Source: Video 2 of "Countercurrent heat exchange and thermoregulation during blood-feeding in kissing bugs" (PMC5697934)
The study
The authors ask how the blood-sucking bug Rhodnius prolixus copes with the heat of a large warm blood meal, using thermography, heat-shock protein measurements, histology and X-ray imaging of the head.

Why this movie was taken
It is part of the description of how ingested blood is moved. A starved fifth-instar larva, free to move in a holder, feeds through a latex membrane on warm rabbit blood containing an iodine compound that absorbs X-rays, so the alimentary canal looks dark where it holds blood. No fluorescent marker is used. Synchrotron X-ray imaging, sagittal (side) view, single panel, after a title card; labels mark head (left), thorax, abdomen (right), and the cibarial and pharyngeal pumps in red. Imaging generally began 1 to 3 min into feeding, at about 6.5 frames per second; playback speed is not stated, and many file frames are repeats. Detector pixel 4.3 µm; no scale bar or clock is visible in the frames supplied.

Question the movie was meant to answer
How do the cibarial and pharyngeal pumps behave during blood intake, and how does their activity relate in time?

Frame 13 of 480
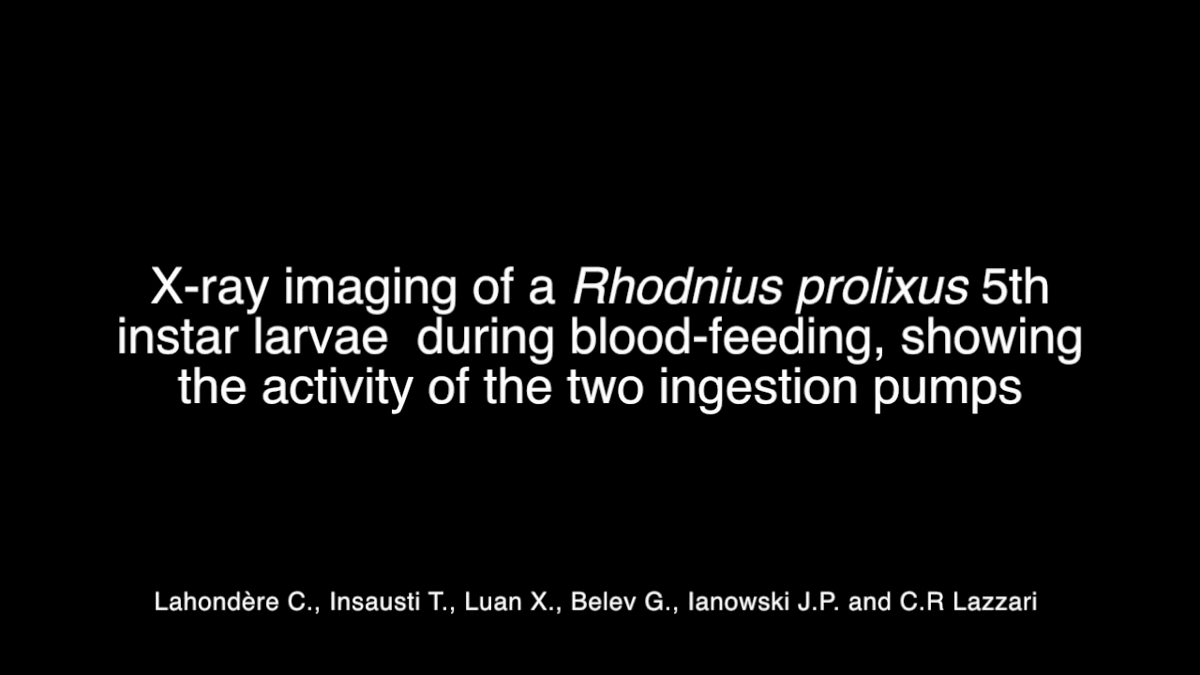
A fifth-instar *Rhodnius prolixus* draws blood through a food canal in its needle-like maxillary stylets, and muscular pumps in the head supply the suction. From other work on bugs, the cibarial pump is a cuticular chamber: dilator muscles pull its flexible dorsal wall outward, lowering the pressure so that blood enters, and when they relax the wall springs back and drives the blood onward. The pharyngeal pump lies just behind it and passes blood into the oesophagus, which leads back to the distensible anterior midgut where the meal is stored. A larva of this stage can take about ten times its own weight of blood in fifteen minutes (PMC3886914), so the head must pass a large volume of warm fluid quickly.

The experiment asks how the two chambers fill and empty, and whether they work together, alternately or independently. Iodine in the blood absorbs X-rays, so a chamber should darken as it fills and lighten as it empties; the signal reports blood content, and muscle action must be inferred from it.

The animal is not yet visible: this frame is a title card announcing two ingestion pumps during feeding. It gives no evidence of the pumps' state. Since imaging generally began 1 to 3 min into feeding, ingestion is probably already under way when the recording starts.

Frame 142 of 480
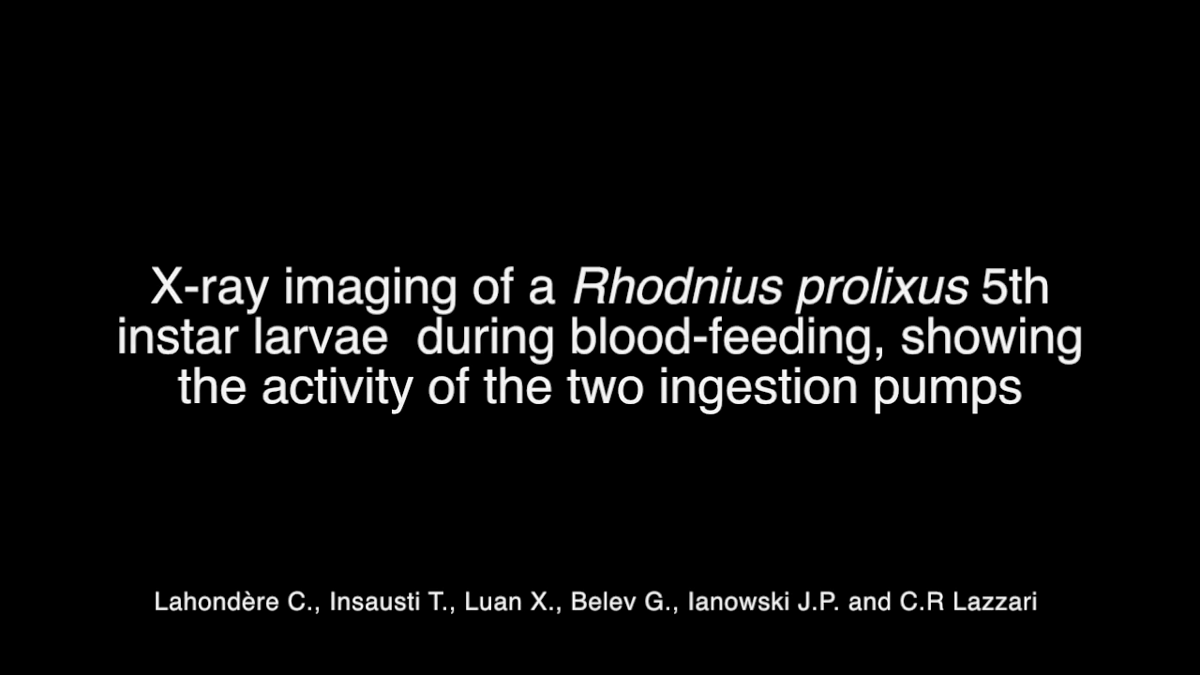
The bug is still out of view: the title card remains, so this interval says nothing about whether either pump is filling, emptying or at rest. The frames elapsed cannot be counted as feeding time, because no part of the animal was recorded in them.

When the head appears, the timing of the two chambers will be the thing to read. If the pharyngeal pump darkens with blood as the cibarial pump lightens, the two are probably working as a relay, one passing its load directly to the other. If both darken and lighten together, they would be acting more like a single chamber, and if their rhythms drift apart, each is probably driven separately. At about 6.5 images per second, a stroke lasting only a few tenths of a second would be caught in just one or two images, so short lags between the pumps may be hard to resolve.

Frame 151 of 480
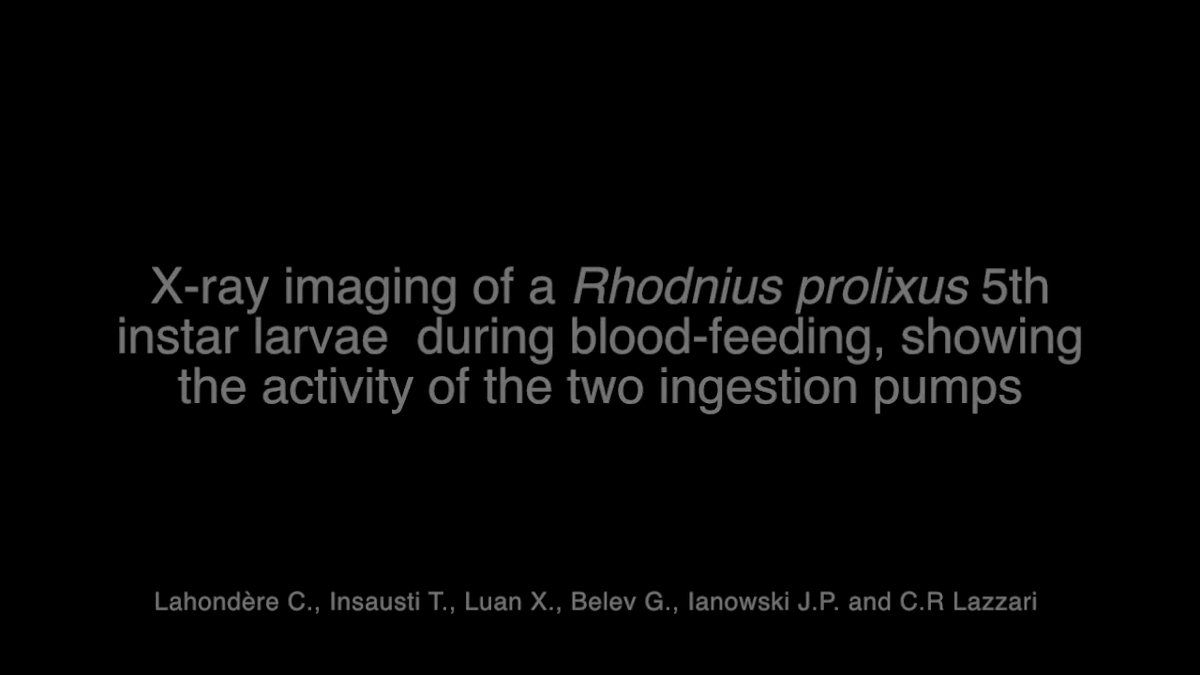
The bug has still not come into view, so neither pump can be said to be filling, emptying or at rest. The title card is only fading out, and that dimming is an edit to the film: it should not be read as X-ray absorption or as blood moving.

If the recording opens next, the animal has probably been feeding for a minute or more, so its pumps should already be cycling and its anterior midgut may already hold iodine-loaded blood. The first images would then catch the pumps at an arbitrary point in their stroke, and whichever chamber looks darker first would not show which one leads. Several complete cycles will be needed to establish the order in which the cibarial and pharyngeal pumps fill.

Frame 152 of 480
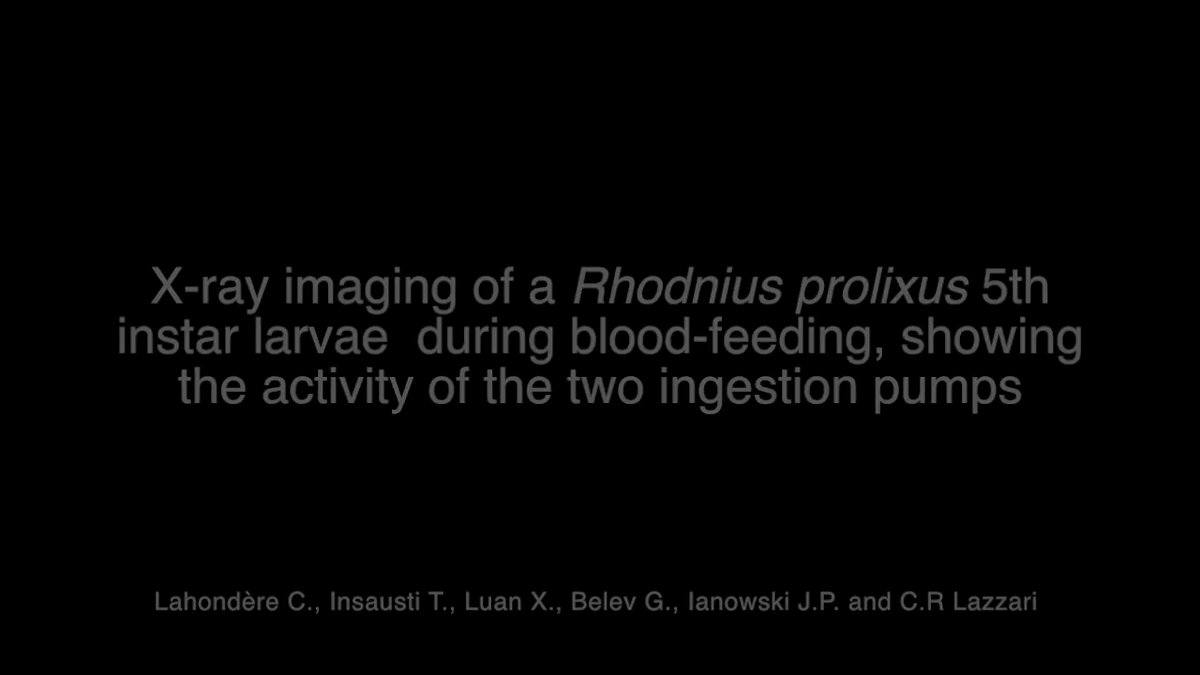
The bug's pumps remain unobserved: the title card has only faded a little further, so neither chamber can be said to fill or empty over this interval, and nothing here bears on whether they work as a relay, in unison or independently.

When the head does appear, the darkness of each chamber will need careful reading. In side view the X-ray beam crosses the whole width of the head, so a chamber darkens according to the depth of iodine-loaded blood along the beam. A pump that looks pale could be collapsed because its dilator muscles have relaxed, or simply not yet refilled from the chamber ahead of it. Because this larva can move in its holder, a shift of the whole head could also mimic a stroke; a true stroke should change the pump while the surrounding cuticle stays in place.

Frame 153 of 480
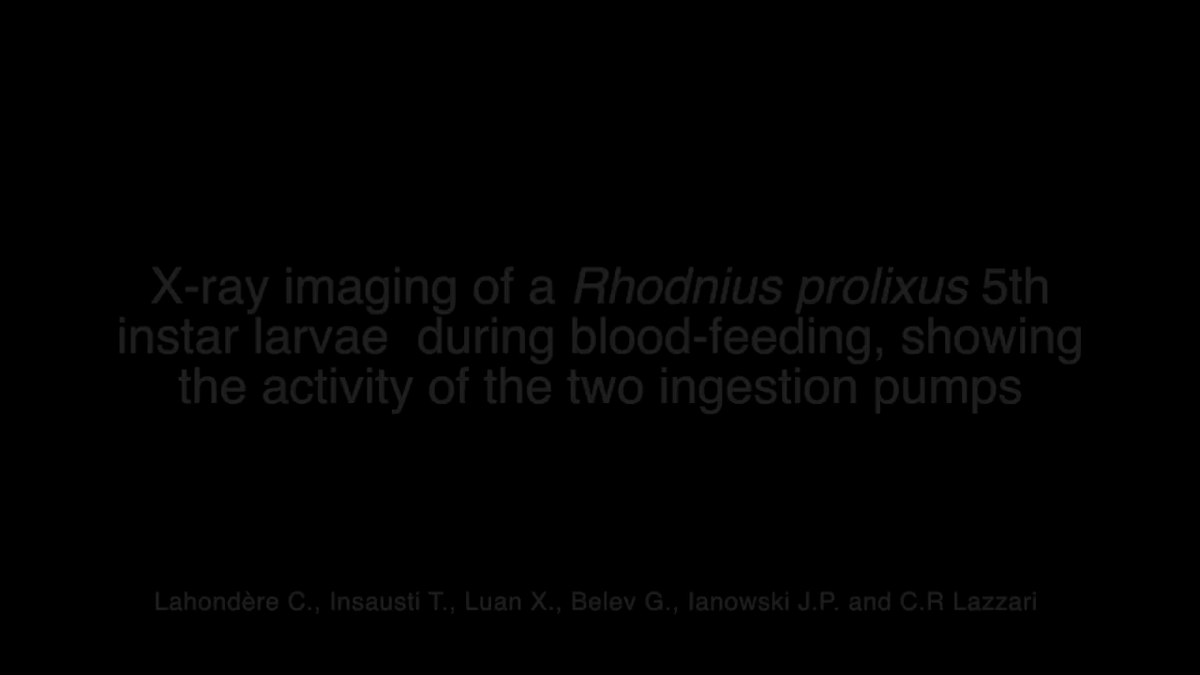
The bug has still not appeared, so the state of its two pumps remains unknown: the title card has almost faded out, and nothing in this interval bears on how the cibarial and pharyngeal chambers are timed.

One point is worth having ready for the first images of the head. Suction alone would not carry blood inward over repeated strokes; something must stop each load from flowing back down the food canal when the cibarial chamber empties. A valve-like closure at the chamber's entrance could do this, or the pharyngeal pump could open at that moment and offer the blood an easier path toward the oesophagus. The second possibility would require the pharynx to darken as the cibarium lightens, whereas a valve alone would leave the relative timing of the two pumps less constrained.

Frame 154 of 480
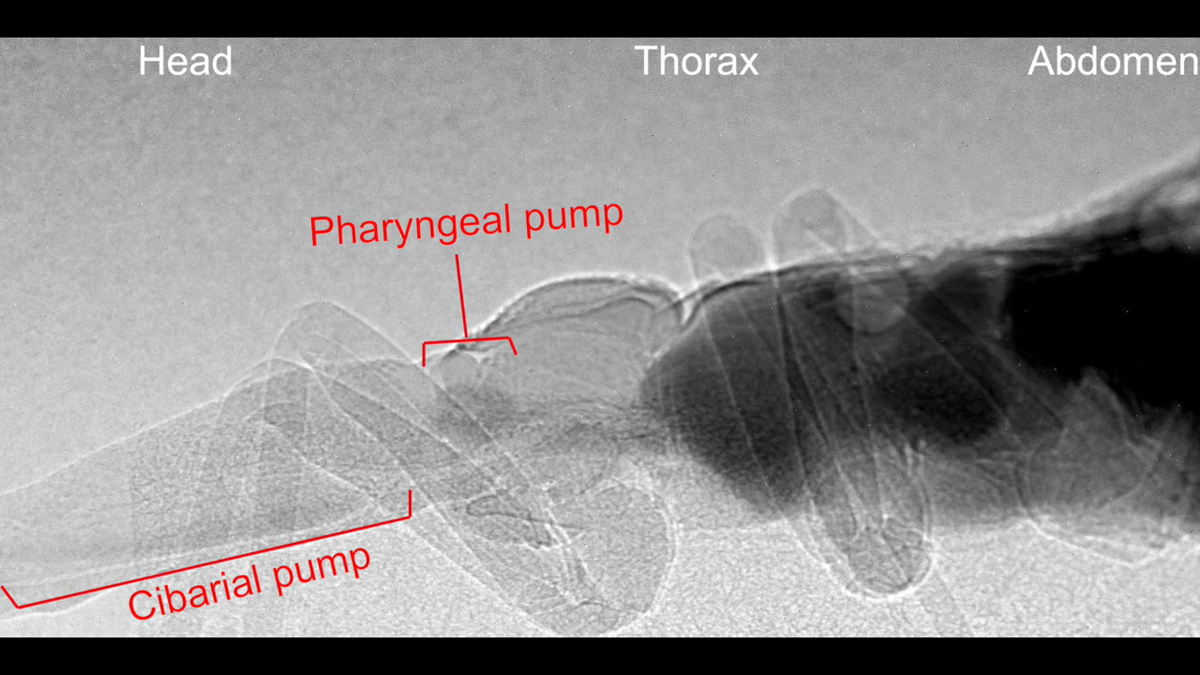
The bug has already swallowed a substantial amount of blood by its first appearance: iodine-loaded blood makes the gut in the abdomen almost opaque and also fills a large rounded sac in the thorax, probably the front of the anterior midgut.

The head holds far less blood along the beam. A modest grey patch at the pharyngeal pump suggests that it contains some blood. The cibarial pump carries a faint shadow along its floor, under the overlapping appendages, so it is probably partly filled and not empty. A faint strand runs from the pharyngeal patch toward the thoracic sac, probably the narrow oesophagus. This contrast fits a system in which small pumps pass blood quickly and the distensible midgut stores it. With some blood in both chambers, the pumps have been caught in mid-stroke, and one image cannot show whether either is filling or emptying.

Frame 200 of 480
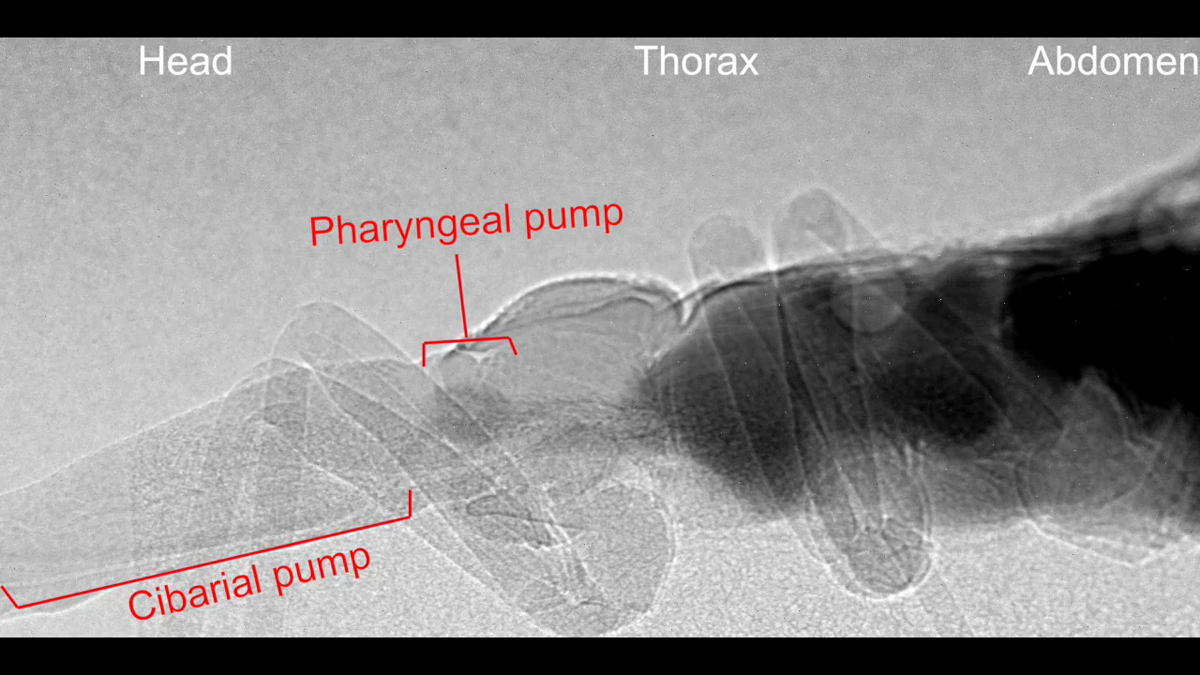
The cibarial pump fills and empties in clear strokes, and the entrance of the pharyngeal pump loads when the cibarium is emptying. Just after the start the cibarial floor pales while the front of the pharyngeal patch darkens. The cibarium then fills along its whole length within one image (frames 164–168) and empties over the next three. As it reaches its palest (frames 178–182) the pharynx is at its darkest, and a thin dark track appears between the rear of the cibarium and the pharynx, as expected if blood is crossing. One image later the cibarium is full again and the pharyngeal entrance has cleared; then the cibarium drains once more (by frames 192–194). The head moves too little to produce this, so a relay from front to back is the best reading, with muscle action inferred.

The front lip of the thoracic midgut darkens each time the cibarium empties and pales each time it refills, so blood is probably pushed right through to the stomach. More slowly, the upper part of the midgut near the abdomen darkens and its thoracic core fades, perhaps a wave of gut-wall contraction.

From frame 195 the first image returns: about nine separate images, some 1.4 s of recording at 6.5 per second, start to replay, so later repeats are not new strokes.

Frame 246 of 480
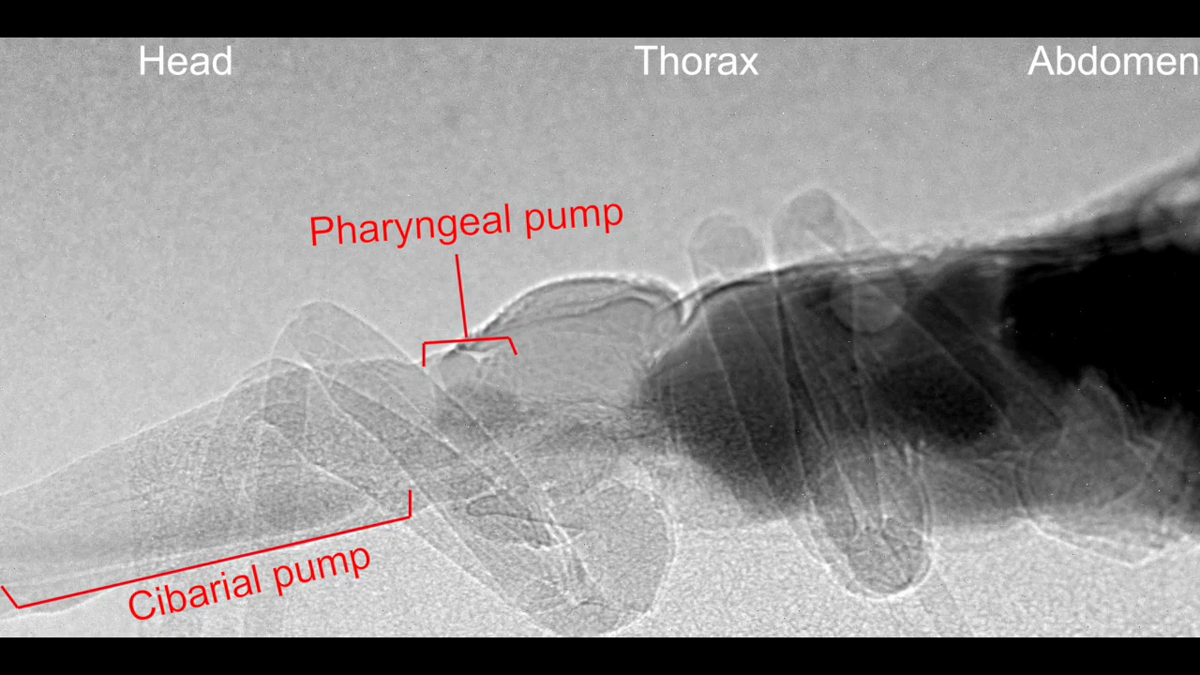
The cibarial pump goes through its strokes again and ends freshly filled, with a broad shadow along its floor, while the pharyngeal entrance holds little blood. This is the replay of the same short recording, so it shows the same strokes once more and does not strengthen the case for regularity.

The stroke is uneven in time. Each complete filling takes one image step, about 0.15 s, whereas emptying is spread over two or three. That would suit dilator muscles that snap the chamber open and a wall that returns more gradually against the resistance of the narrow gut ahead, although at this sampling rate faster strokes could be missed and give a false shape.

The pharyngeal patch is not empty when the cibarium is full: a pale, smaller remnant stays. Its entrance changes most, so the pharynx probably does not clear completely between strokes, and the relay is an exchange of part of the load. The midgut's core fades and returns as the sequence restarts, so the return is not a recovery by the gut.

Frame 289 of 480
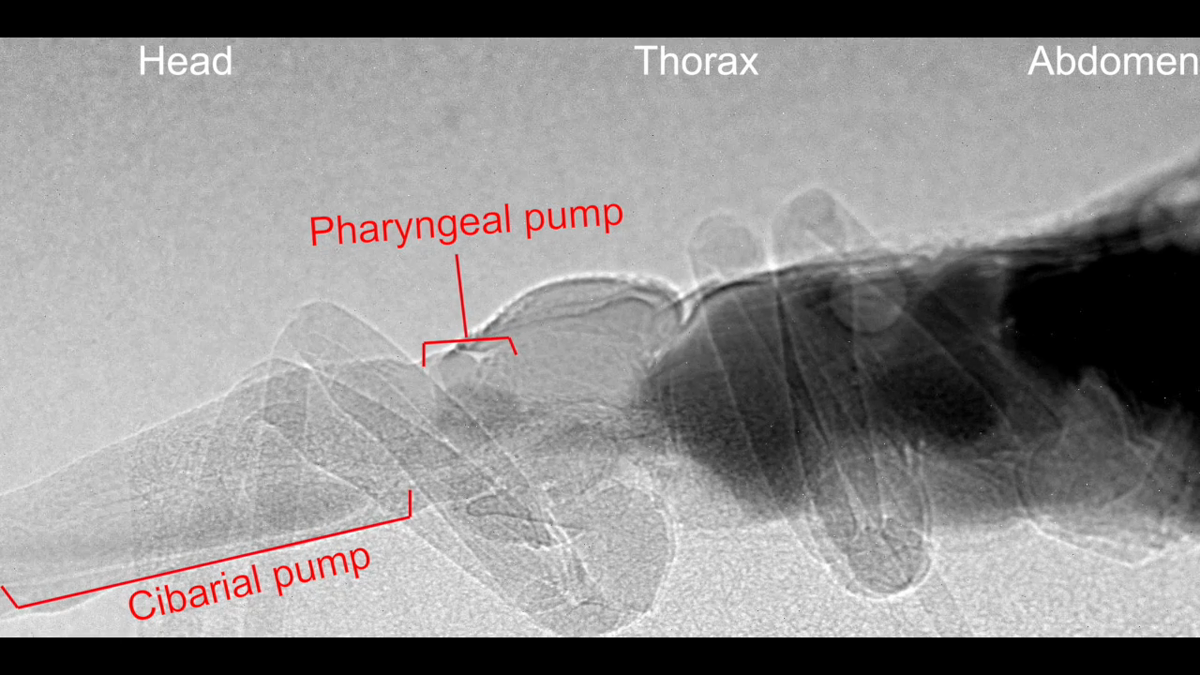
The cibarial pump empties its load backward and the pharyngeal pump receives it. Starting full, the cibarium pales step by step, and when it is palest (frames 260–264) the pharyngeal entrance is at its darkest and is joined to the rear of the cibarium by a thin dark track. The two chambers are therefore not empty together. The cibarium then refills in one step while the pharyngeal entrance clears. In its next emptying (frames 273–276) the pharyngeal load is compact and sits farther back, and the oesophageal strand is at its palest, so blood may be held in the pharynx at that moment before passing on.

The pharyngeal entrance, the oesophageal strand and the front lip of the thoracic midgut darken in the same image at the strongest handover. Blood therefore crosses the head in less than about 0.15 s, or an already filled column is pushed along. This makes it uncertain whether the pharynx pumps actively here or is filled by pressure from the cibarium.

The closing image is the same as the opening one because the recording is replayed, so the match is not evidence of a fixed rhythm.

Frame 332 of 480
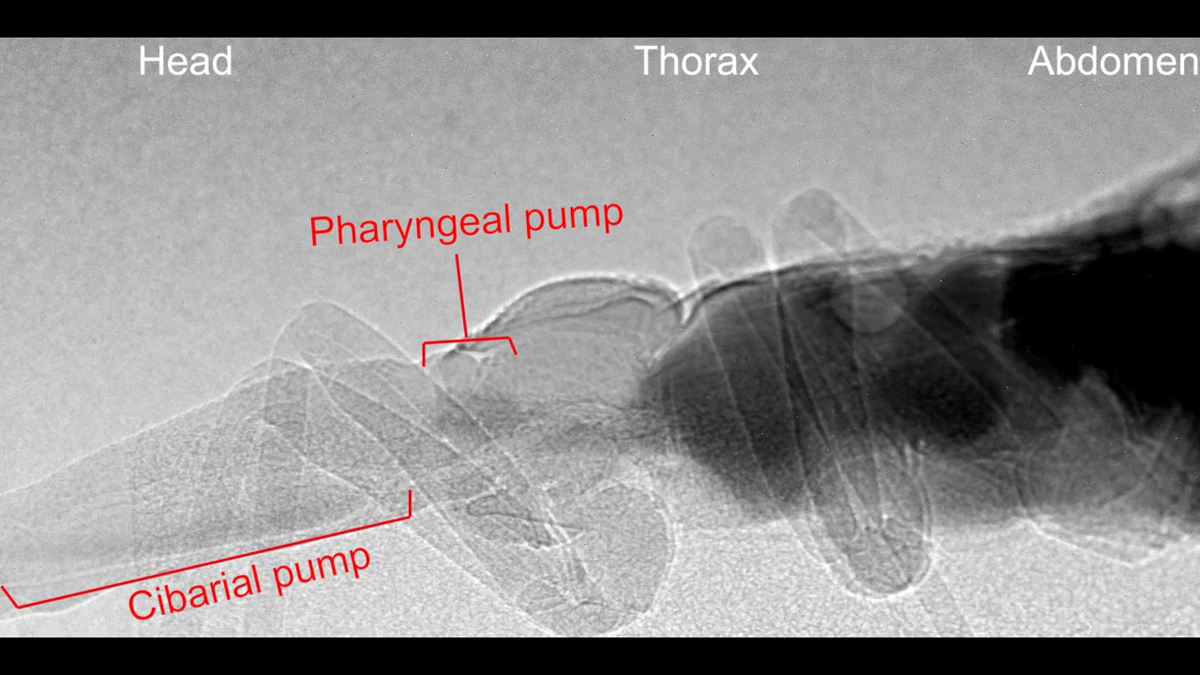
The two head pumps run through the same replayed strokes: the pharyngeal entrance loads as the cibarial pump empties and clears as the cibarium refills. At the end the cibarium has just passed its fullest point and begins to drain, while the pharynx is pale. The pharyngeal patch is smeared toward the oesophagus at this moment, but that image does not show an expulsion: the oesophageal strand is not darker than usual, and it is darkest when the pharynx is most loaded.

The stored meal follows a slower course. Through one pass of the recording the upper part of the midgut near the thorax–abdomen junction darkens steadily over several pump strokes, while the dark core in the thorax fades toward the end of the pass. This is too slow to be a single swallowed load. A contraction of the gut wall that moves blood from one part to another is likely, since the anterior midgut of *Rhodnius* makes peristaltic waves after feeding (PMC4405368). The abrupt re-forming of the core is only the restart of the replay. No net enlargement can be judged in so short a record.

